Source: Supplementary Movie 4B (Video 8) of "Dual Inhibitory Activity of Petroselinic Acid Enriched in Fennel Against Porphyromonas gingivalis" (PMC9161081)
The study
The authors test an n-hexane extract of fennel seeds (HEF) on the periodontal bacterium Porphyromonas gingivalis and on its secreted proteases, the gingipains, and ask how the bacterial products act on human oral epithelial cells.

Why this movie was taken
It is part of a cell detachment assay. Confluent monolayers of Ca9-22 cells (an oral squamous epithelial carcinoma line) were washed free of serum and given culture supernatant of 48-h grown wild-type P. gingivalis, which contains gingipains. The supernatant had first been incubated with HEF at 640 µg/mL for 10 min at 37°C; the mixture on the cells contained 10% DMSO. Companion movies show vehicle control and HEF at 160 µg/mL. Single panel, bright-field time-lapse, no fluorescent marker. One frame per minute for 30 min; the printed clock runs from 00:00 to 00:30 (hours:minutes), beside the label "HEF 640". No scale bar is given.

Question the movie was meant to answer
What happens, if anything, to the shape and attachment of the epithelial cells over 30 min with this HEF-preincubated supernatant?

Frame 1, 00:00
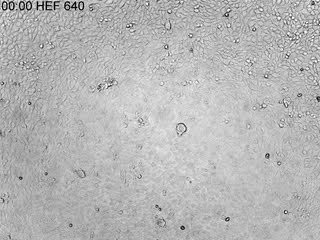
The Ca9-22 cells form a closed epithelial sheet, held to one another by cadherin junctions and desmosomes and to the dish by integrins gripping matrix proteins. Those anchors resist the inward pull of each cell's actomyosin cortex, which is why an attached cell stays spread. P. gingivalis secretes gingipains, cysteine proteases that cut after arginine (RgpA, RgpB) or lysine (Kgp); in other work they degrade cadherins, integrins and matrix, so epithelial cells round up and lift, much as in trypsin. Washing away serum removes competing substrate and protease inhibitors. The experiment asks whether gingipains preincubated with HEF can still cut these anchors; 10% DMSO, itself a stress on cells, needs the vehicle movie as its control.

At time zero the monolayer is still attached and spread: flattened, polygonal to elongated cells abut one another with thin, faint borders, clearest in the upper part of the field and in the close-up. Scattered bright or dark round bodies, single or clustered, are probably loosely attached, dividing or dying cells already present, so they form the baseline for later rounding. The pale centre and lower field carry weak contrast, probably from uneven illumination or focus, and should not be taken as bare dish.

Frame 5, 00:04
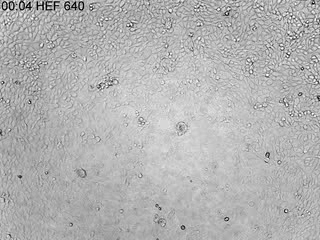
The Ca9-22 sheet is still attached and closed after four minutes. Neighbouring cells keep their spread, polygonal to elongated shapes and their places, and no gaps have opened between them, so enough junctions and integrin contacts remain to balance cortical tension. Some of this could be the lag while proteases cut enough anchors for a cell to yield. That lag is short, though: in both vehicle-control movies, cells given supernatant without HEF have already drawn into separate plump bodies by this minute. The response here is therefore delayed or weaker, as expected if HEF has slowed the gingipains, although direct effects of the extract on the cells are not excluded.

Cell borders and the clustered round cells do become slightly more distinct, mainly in the upper field and along the right side. Slight contraction could do this, and 10% DMSO could contribute by briefly drawing water out before it enters the cells. However, the large isolated round cell near the centre loses its sharp rim within two minutes while its granular interior emerges, without leaving its place, so a focus shift probably explains much of the change. I would not count it as rounding yet.

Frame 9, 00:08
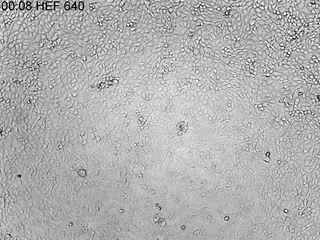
The Ca9-22 cells now probably show their first shape response: they appear to be drawing in and thickening while still anchored. Across the upper field and down both sides, flat, faint cells gradually come to look like separate, plump, lens-shaped bodies with bright centres and dark edges, as expected when a thicker cell bends more light. Outlines also emerge in the formerly featureless centre, supporting the earlier view that it was not bare dish.

Cells keep their positions and no clear gaps open, so enough matrix contacts still hold. Residual gingipain activity cutting cadherins and integrins would let cortical tension pull the cells inward like this, but DMSO or the extract itself could also make them contract. Focus drift still contributes, because some scattered dark bodies fade as the sheet sharpens. The change therefore shows neither failed nor complete inhibition; outright rounding or lifting would be the stronger test.

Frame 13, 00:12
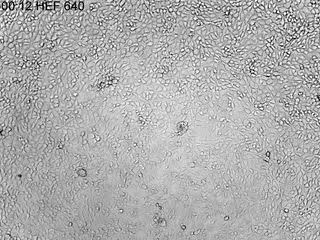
The Ca9-22 sheet probably continues to contract in place: more cells are becoming short, thick and lens-shaped while keeping their neighbours and footholds. The change builds gradually from minute to minute, strengthening in the upper field and along the right side, and it now includes cells nearer the centre that were barely outlined before. The dark cluster left of centre in the upper field seems to widen, because attached cells along its upper edge become beaded and distinct, but it does not travel, and no cell clearly lifts away or leaves a hole.

This pattern fits cortical actomyosin tension winning slowly over a partly weakened set of junctions and integrin contacts, with enough matrix anchors left to hold each cell. Residual gingipain cutting could cause that weakening, but shrinkage or contraction provoked by DMSO or HEF would look similar at this stage. Focus may still add a little, since one or two isolated bodies lose their crisp rims, although most now hold theirs. Attachment has therefore persisted through 12 minutes, while the spread shape probably has not. In one vehicle-control movie at this minute the sheet has already torn into strands with bare dish between them, and in the other the cells are rounded and separate.

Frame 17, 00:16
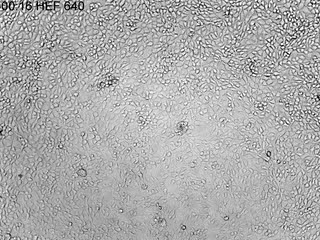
The Ca9-22 sheet keeps its hold on the dish while its cells probably go on thickening slowly, with no sudden release. Across the upper field and right side, more cells look plump and bright-centred, and small groups near the right of centre show rounder outlines. In the close-up, however, nearly every cell and cluster keeps its place and neighbours, and no tear or bare patch opens.

The slow pace helps sort the causes. Osmotic shrinkage from DMSO should peak within minutes and reverse as DMSO enters (a shrink-then-swell course measured in other cells, PMC5590898), so it poorly explains a change still creeping forward at 16 minutes. Gradual loss of adhesion to residual gingipains, or a sustained cytoskeletal effect of DMSO or HEF, fits better. Focus is now a smaller worry, because most isolated round bodies keep their contrast while the sheet goes on changing. The remaining integrin contacts evidently withstand cortical tension. In the vehicle-control movies the cells have by now gathered into clumps and strands around bare dish, so supernatant preincubated with HEF plainly acts less strongly on the sheet.

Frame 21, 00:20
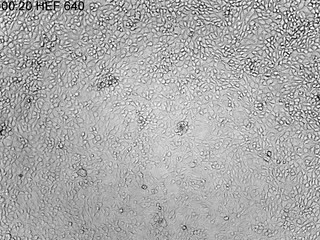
The Ca9-22 sheet remains anchored through 20 minutes, but one cell in the lower centre probably rounds up in place. It was a pale, flat oval in earlier frames; between 16 and 20 minutes its outline closes into a compact circle and gains a sharp dark rim around 19 minutes, as expected when a spread cell pulls in and becomes taller. Neighbouring isolated round bodies keep roughly the same contrast meanwhile, so a focus change is unlikely to explain it. It stays where it was, so this is rounding without visible release. Residual gingipain cutting could have freed it from its neighbours, but entry into mitosis or cell death would also round a single cell.

Elsewhere further change is slight. Most cells keep the compact shapes, neighbours and places they had at 16 minutes, and no tear or bare patch opens, so the remaining matrix contacts still carry cortical tension. Beading beside the dark cluster left of centre in the upper field adds little more: it developed mostly earlier, along with the rest of the sheet.

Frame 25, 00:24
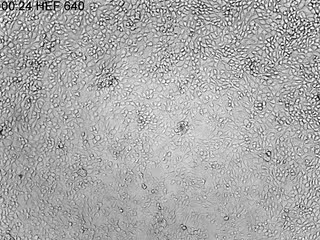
The Ca9-22 sheet is close to a standstill: still anchored and closed at 24 minutes, with at most a little further thickening. Cells in the upper field and along the sides look slightly plumper and more sharply edged. In the close-up, cells otherwise keep their neighbours and places, and no tear or retracting edge appears, so the remaining matrix contacts still hold against cortical tension.

The cell in the lower centre that gained a dark rim keeps it and stays put, which supports true rounding. A fainter cell beside it begins to darken at its edge as well, perhaps the start of a second rounding. Other isolated round bodies do not fade together, so focus drift explains little of this interval.

A soft, out-of-focus shadow enters from the left side and glides steadily over the upper-left sheet. The cells beneath it do not move, so it is probably loose material or a floating clump carried above the monolayer, not a patch of sheet lifting.

The lag suggested at four minutes no longer explains the intact sheet, because supernatant without HEF has broken the vehicle-control monolayers into clumps well before this time. Suppressed gingipain cutting is the likeliest reason, though HEF acting on the cells themselves is not excluded.

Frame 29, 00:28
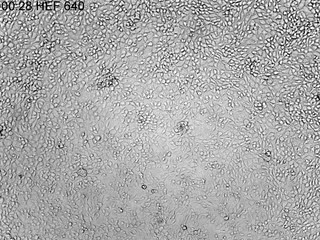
The Ca9-22 sheet holds its state through 28 minutes: its cells remain closed up, anchored and probably somewhat contracted, with no further sheet-wide rounding. In the upper field and close-up, the same compact cells keep their neighbours from minute to minute, the clusters neither spread nor break up, and no tear opens. Cortical tension and the surviving integrin and junctional contacts therefore appear close to balance. If anchors were still being cut quickly, more cells should be yielding by now, so gingipain activity is probably low, though slow cutting below the threshold for release would look the same.

A few cells may still yield singly. The rounded cell in the lower centre keeps its sharp dark rim without moving, and the cell beside it now shows a distinct dark edge too, so it is probably rounding in turn. Both stay attached or at least in place. The out-of-focus shadow continues its steady course across the upper centre over unmoved cells, which fits material floating above the sheet rather than detachment beneath it.

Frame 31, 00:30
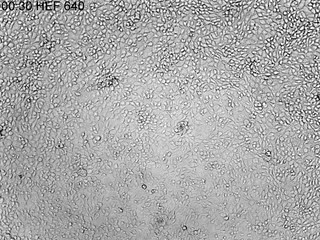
The Ca9-22 sheet ends the assay anchored and closed, with no visible change in cell shape over these last two minutes. The compact cells and clusters keep their outlines, neighbours and footholds, and no tear or retracting edge appears, so the surviving integrin and junctional contacts still carry cortical tension. The two rounded cells in the lower centre remain in place. The shadow drifts on toward the upper edge of the field and leaves the same cells behind it, which confirms floating material rather than lifting cells.

Over 30 minutes, the cells probably contracted modestly and then levelled off without sheet-wide rounding or release. The vehicle-control movies go much further: their cells pass through a similar plump, beaded stage within about the first five minutes, then round fully and gather into clumps around bare dish. Cells in the 160 µg/mL movie end in between, more rounded and separate but still in place. That ordering fits dose-dependent inhibition of gingipains by HEF, with the residual contraction perhaps reflecting protease that escaped. The movies do not exclude HEF stiffening or harming the cells themselves, because none shows HEF without supernatant or with washed-in active protease.

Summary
Ca9-22 cells stay spread because cadherin junctions and integrin-matrix contacts resist the inward pull of cortical actomyosin. Gingipains can cut these anchors, so active protease should make cells round up and then lift. At 00:00 the cells form a flat, confluent sheet with faint borders. The main change comes between 00:04 and 00:16, fastest up to about 00:12: cells over much of the sheet become shorter, plumper and more sharply outlined, probably by contracting and thickening in place. A focus shift blurs the reading in the first minutes, when several isolated bodies lose contrast, but matters less later. From 00:16 to 00:24 the change slows, and from 00:24 to 00:30 it nearly stops. One cell in the lower centre rounds in place around 00:19 and a neighbour follows from about 00:22; neither leaves. Cells keep their neighbours and footholds throughout, and no sheet peels, tears or leaves a bare patch. In the vehicle-control movies, by contrast, cells are plump and separate by 00:04 and gathered into clumps around bare dish by 00:16. Low residual gingipain activity after HEF treatment fits this difference, though DMSO or HEF acting on the cells could cause part of the contraction.

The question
The cells stay attached for 30 minutes, but probably do not keep their original spread shape. The movie answers the attachment part clearly at the scale of the sheet: 00:00, 00:16 and 00:30 show the same cells and clusters in place without bare patches. It answers the shape part only partly. Comparing 00:04 with 00:08 and 00:16 suggests widespread partial contraction, and 00:24 and 00:30 show it levelling off, but early focus shift prevents measuring its extent, and narrow gaps between neighbours could go unresolved. Set beside the companions, the effect is ordered by dose: supernatant with vehicle rounds and clumps the cells, 160 µg/mL leaves them more rounded and separate but in place, and 640 µg/mL leaves a closed sheet. Preincubation with HEF therefore goes with protected attachment. That HEF does this by inhibiting gingipains is the likeliest reading, not something the movie reports.

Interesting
Shape change appears to separate from detachment: the cells reach a plump, beaded state like that of the vehicle control at about 4 to 6 minutes, then stop there. Reduced protease could stall the same process, with junctions yielding before integrin contacts, or the solvent could contract the cells. I am moderately sure of the compaction and unsure of its cause. Heat-inactivated or gingipain-null supernatant with the same DMSO and HEF, with E-cadherin and integrin staining and focus-locked imaging, would separate these.

Cells in the upper and right regions seem to respond more than those in the centre, and the difference lasts to the end. In one vehicle-control movie the centre also lags but catches up by about 00:16, so uneven optics alone may not explain it. Crowding, or less protease reaching the centre, are guesses, and starting focus could still matter. Confidence is low. Repeating this at several seeding densities with z-stacks would test it.

Two neighbouring cells in the lower centre round one after the other, from about 00:16 and 00:22, inside a sheet that is otherwise nearly still. Local loss of anchors, mitosis or death could each do this. Confidence in the rounding is moderate and in its cause low. A live-dead dye, a DNA stain and a gentle wash after the assay would distinguish them.

